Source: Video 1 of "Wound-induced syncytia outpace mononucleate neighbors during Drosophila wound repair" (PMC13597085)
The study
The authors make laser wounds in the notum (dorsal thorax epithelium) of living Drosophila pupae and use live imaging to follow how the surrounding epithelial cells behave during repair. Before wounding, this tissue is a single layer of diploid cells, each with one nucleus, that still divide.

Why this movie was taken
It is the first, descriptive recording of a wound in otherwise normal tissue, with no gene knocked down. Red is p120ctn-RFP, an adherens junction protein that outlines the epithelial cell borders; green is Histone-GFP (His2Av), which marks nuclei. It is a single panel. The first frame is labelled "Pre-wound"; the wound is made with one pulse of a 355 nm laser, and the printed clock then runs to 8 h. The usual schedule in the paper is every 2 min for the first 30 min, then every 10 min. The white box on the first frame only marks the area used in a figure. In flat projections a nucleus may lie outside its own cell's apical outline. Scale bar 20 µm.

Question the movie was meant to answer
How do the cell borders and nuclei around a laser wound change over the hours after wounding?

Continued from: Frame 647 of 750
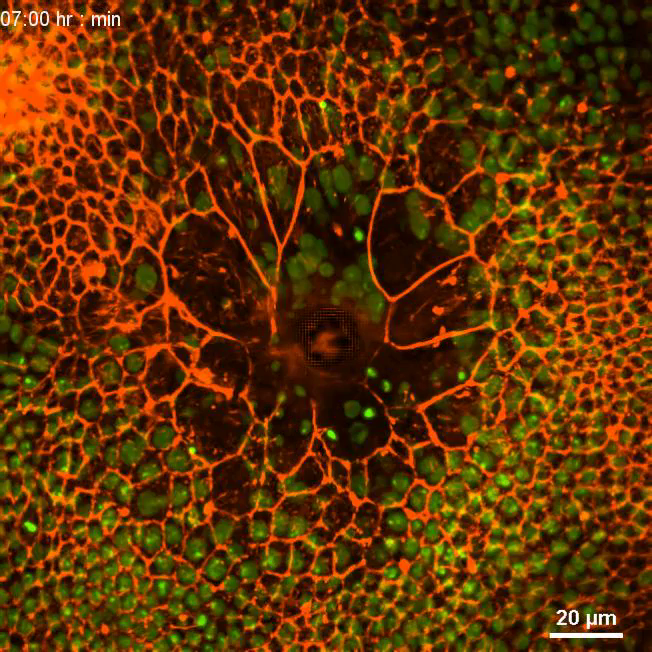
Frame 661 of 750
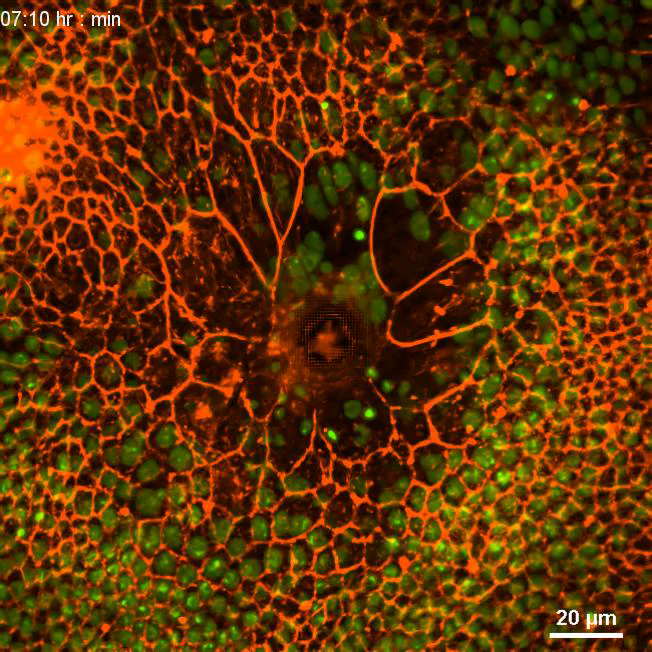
Behind an almost stationary front, many borders on the flank with the broad, streak-filled unit look broken or faint, but not all of this is junction breakdown. Both p120ctn and histone signals dim across this flank while they hold steady elsewhere, so part of the sheet is probably leaving the imaged depth or being covered. The border between the broad unit and the small triangular cell beside it frays and shows a gap of a few micrometres, with the rest drawn into a smooth arc toward the scar. This could be a junction letting go under tension, yet most of the border is still there, so fusion isn't shown.

Farther back, several narrow cells lose sections of border and leave puncta among dim nuclei, a better case for early breakdown between living cells. The coarsely streaked cell's outline is now fragmented. More p120ctn clumps and streaks fill the broad unit, probably as junction material is internalised, or as debris lying above it.

The neighbour's large nucleus is now dim and blurred, probably from the same change in depth. The smeared body has moved along the tissue edge, which may also tilt nearby cells. Dead nuclei and the lagging side barely change.

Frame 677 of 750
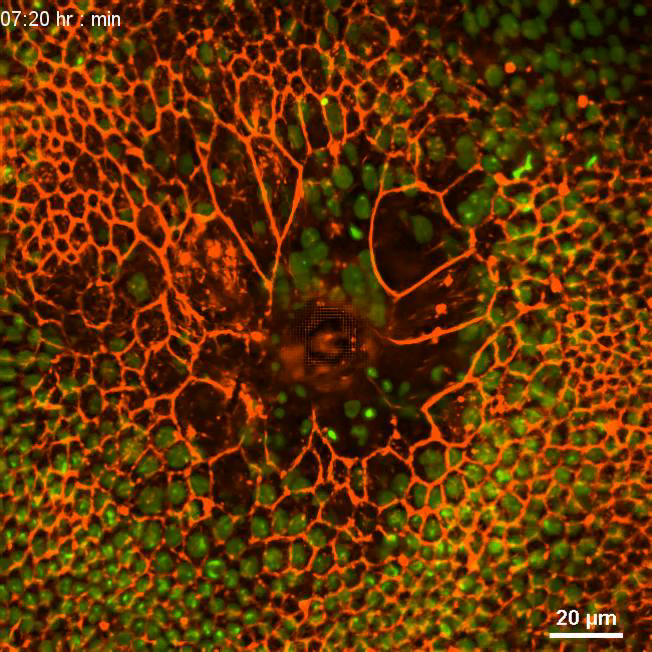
The probable syncytia are remodelling borders again at the front and behind it, while the scar-side outline barely advances. In the unit next to the rounded compartment, the smooth bend of the U fades to a faint trace within 10 minutes, leaving the lower border running freely toward the scar. This fits a junction being released, or one dipping below the imaged depth. On the lagging side, most of the thin border among the dead nuclei fades, so that contact wasn't stable.

Behind the opposite front, narrow cells have merged into a broader outline holding several separate nuclei, supporting fusion there. Frayed p120ctn strands now bridge most of the gap beside the triangular cell, so that junction is being remodelled more than lost. Beside it, the broad unit's fine streaks are joined by coarse clumps, perhaps internalised junction material being gathered, or debris above the sheet. Nearer the lagging side, two compartments lose clumps, suggesting clearance.

The smeared body has left, exposing an intact network.

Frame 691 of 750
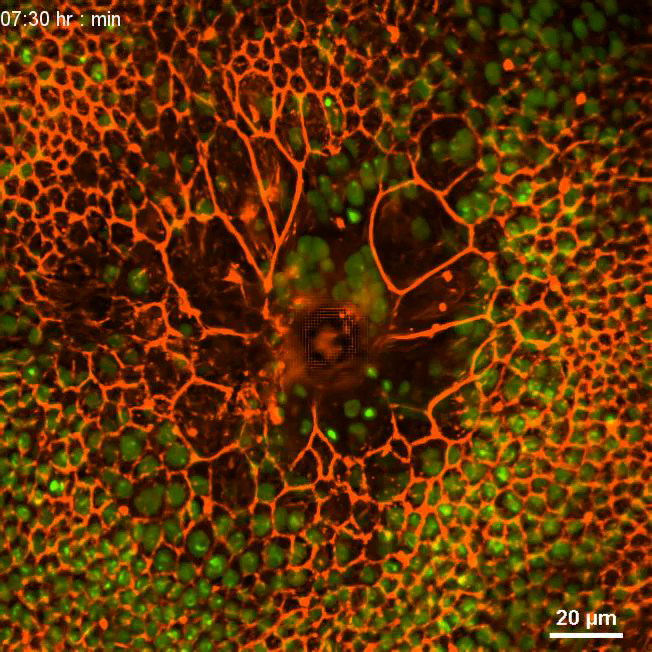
The flank behind the broad unit now loses much of its visible p120ctn, but this isn't clearly fusion. The rounded cell with an intact outline at 7:20 and several neighbours leave a roughly 30 µm area with free border stubs and at least two nuclei, one of them large. Histone signal falls in the same area as the borders, and far fewer nuclei are visible there than earlier in repair, while other regions keep both. Fusion should leave the pooled nuclei behind, so the sheet has probably sunk out of the imaged depth or been covered; nuclei carried away inside a fused cell remain possible.

The border between the broad unit and the triangular cell is continuous again, so it was remodelled rather than lost. The unit's coarse clumps are gone, leaving one star-shaped body. Such rapid loss fits mobile debris or a cell above the sheet better than gathered junction material.

Behind the rounded compartment, a smooth outline now encloses several nuclei, probably another syncytium and a stronger case than the dim flank. On the lagging side, thin borders have re-formed. Beside the scar, a thin border begins to return where the U's bend was, and the scar persists.

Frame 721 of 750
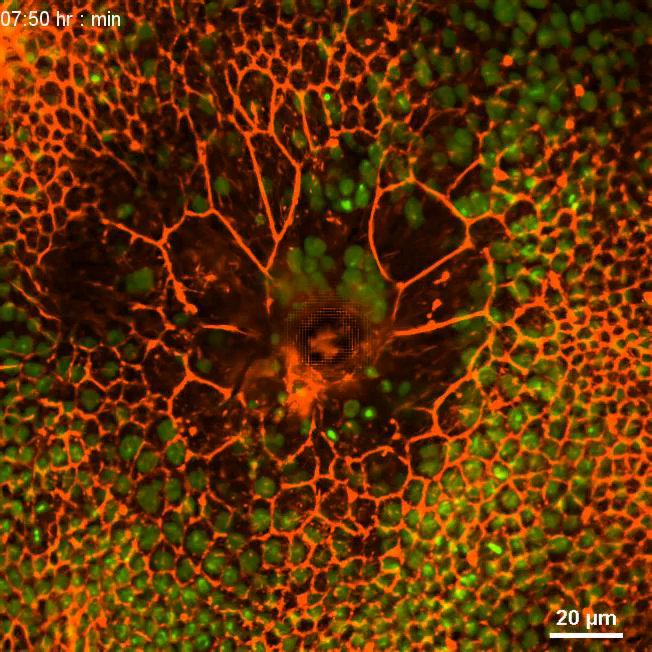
The flank behind the broad unit keeps fading in both markers, so its missing borders can't be counted as fusion. The borderless area extends into rows of small cells that were still outlined at 7:30; puncta and short p120ctn strips remain at 7:40, then mostly vanish by 7:50. Histone fades with them: only a few nuclei are visible in an area that held about two dozen early in repair, while a field of similar cells elsewhere keeps both its borders and about thirty nuclei. A change in depth or something covering the sheet explains this at least as well as junction clearance. The large nucleus looks lobed at 7:40 and squarer at 7:50, so overlapping nuclei are as plausible as endoreplication.

The broad unit's thick outer border now ends freely, separated from the radial border it joined. Earlier gaps like this resealed, so it isn't yet evidence of merger.

Beside the rounded compartment, a short scar-side border has re-formed, almost enclosing the unit. The U's loss was therefore temporary.

The star-shaped body has broken up or left. A bright, spiky mass beside the scar could be debris or a hemocyte. Dead nuclei persist, while distant cells still show mitotic bars.

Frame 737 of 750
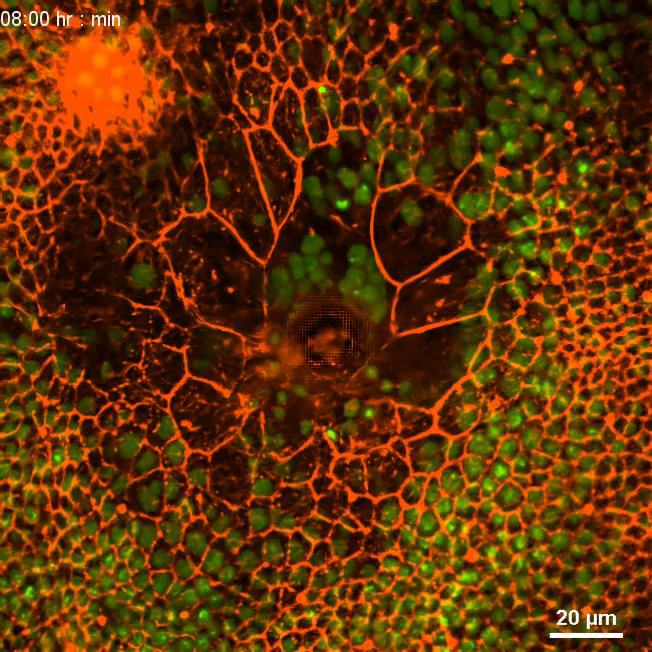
The broad unit's outline has resealed, so its open border was a brief rearrangement. Its thick outer border, which ended freely, has thinned and frayed and now joins the strand running to the scar, as if junction material were redistributed or two free edges met. Across the wound, the short scar-side border now meets its neighbour, closing that unit off from the scar.

Behind the broad unit, most of the borderless area persists, but almost no nuclei are visible in it and fine curved borders reappear along its outer edge. Some junctions were therefore hidden or have been remade, and fusion there remains unproven. Its large nucleus is now round and still about twice the diameter of distant ones, which fits the extra DNA measured beside other notum wounds (PMC10943363), though this movie can't measure it.

A bright body about 25 µm wide, containing rounded spots, covers distant cells; it could be a hemocyte cluster or a fat body cell, which are known to travel to pupal wounds (PMC6113741). The spiky mass beside the scar has gone, so it was probably mobile. At 8 hours the packed nuclei, a few compact dead nuclei and the scar remain. Whether the epithelium is continuous beneath the scar can't be told from these markers.

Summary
The notum repairs the wound by replacing its small diploid cells with a few large units, probably syncytia, that extend inward. Before wounding, p120ctn outlines an unbroken, dividing sheet. The pulse destroys a central disc about 20 µm across, and junctions break down over 65–75 µm within 10–20 minutes. By about 1:00, surviving borders form radial strands, while broad compartments holding several nuclei appear between them. From 1:40 to 4:40 these units advance and lose internal borders. A smaller cell is cut off from the margin and then apparently absorbed. Pooled cytoplasm and actin could help the units spread; neither is labelled here, but in the paper's companion movies cytoplasmic GFP enters a neighbour within minutes and actin-GFP from one cell collects at the leading edge. By 4:40 long borders meet beside the scar, and by 5:30 they have nearly stopped moving. Rounded nuclei pack beside the scar in one unit, while other units lose theirs from view. Compact dead nuclei near the scar fall from about 35 at 1:00 to 14 at 4:40 and 3 at 8:00. From 6:00 to 8:00, junctions are mostly remade in place. The scar and some debris remain, but whether the sheet is continuous beneath them isn't reported by these markers; other notum laser wounds close in 3–6 hours (PMC10943363).

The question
The movie answers this partly. Borders first fragment, then lengthen radially around large compartments, while many borders between surviving cells disappear (0–20 minutes; 1:00–4:40). Living nuclei become grouped within shared outlines, clearly at 2:20 and 3:00. About a dozen fill the largest compartment until 3:20, but almost none are visible there by 4:20; elsewhere nuclei pack beside the scar (5:30–8:00). The narrow cell's loss at 3:50–5:30 is the best single sequence for fusion. Fusion is the best explanation overall, and it has been reported in this tissue (PMC10943363). Here, p120ctn loss alone doesn't prove cytoplasmic continuity: several late gaps resealed, and nuclei can lie outside their apical outlines. In the companion movies, GFP mixing precedes border loss, so the borders here probably date fusion late. DNA gain and the moment of closure can't be read from this movie.

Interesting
1. Nuclei crowd beside the scar in one large unit from 5:30 to 8:00, while the largest compartment and a unit across the wound lose theirs from view (3:30–4:20 and 4:40–6:20). Syncytia may move nuclei forward or deeper. The crowding is clear; active transport is a guess. Track the nuclei in full depth with labelled microtubules and actin, and disrupt dynein or the LINC complex in the epithelium.

2. Borders open and then reappear within 10–30 minutes (6:20–6:40 and 7:10–8:00). Junction dismantling may be reversible before membranes fuse, or depth changes may hide borders. A broader loss behind one flank from 7:30 is probably not good evidence for fusion, because histone signal fades with the borders. My confidence is low to moderate. Image full-depth stacks with a membrane marker, and test for mixing with photoactivated cytoplasmic GFP.

3. Nuclei roughly 35–60 µm from the scar become somewhat larger from about 5:00, while distant ones don't change, and one behind the broad unit at 7:00 and 8:00 is about twice the diameter of distant nuclei. Endoreplication probably accompanies fusion: in other notum wounds, nuclei within 100 µm average about 8C by 3 hours and are larger in volume by 6 hours (PMC10943363). My confidence is moderate, because flattening, overlap or focus could mimic it here. Measure DNA content per nucleus in 3D at matched times, and compare units that fused with cells that didn't.

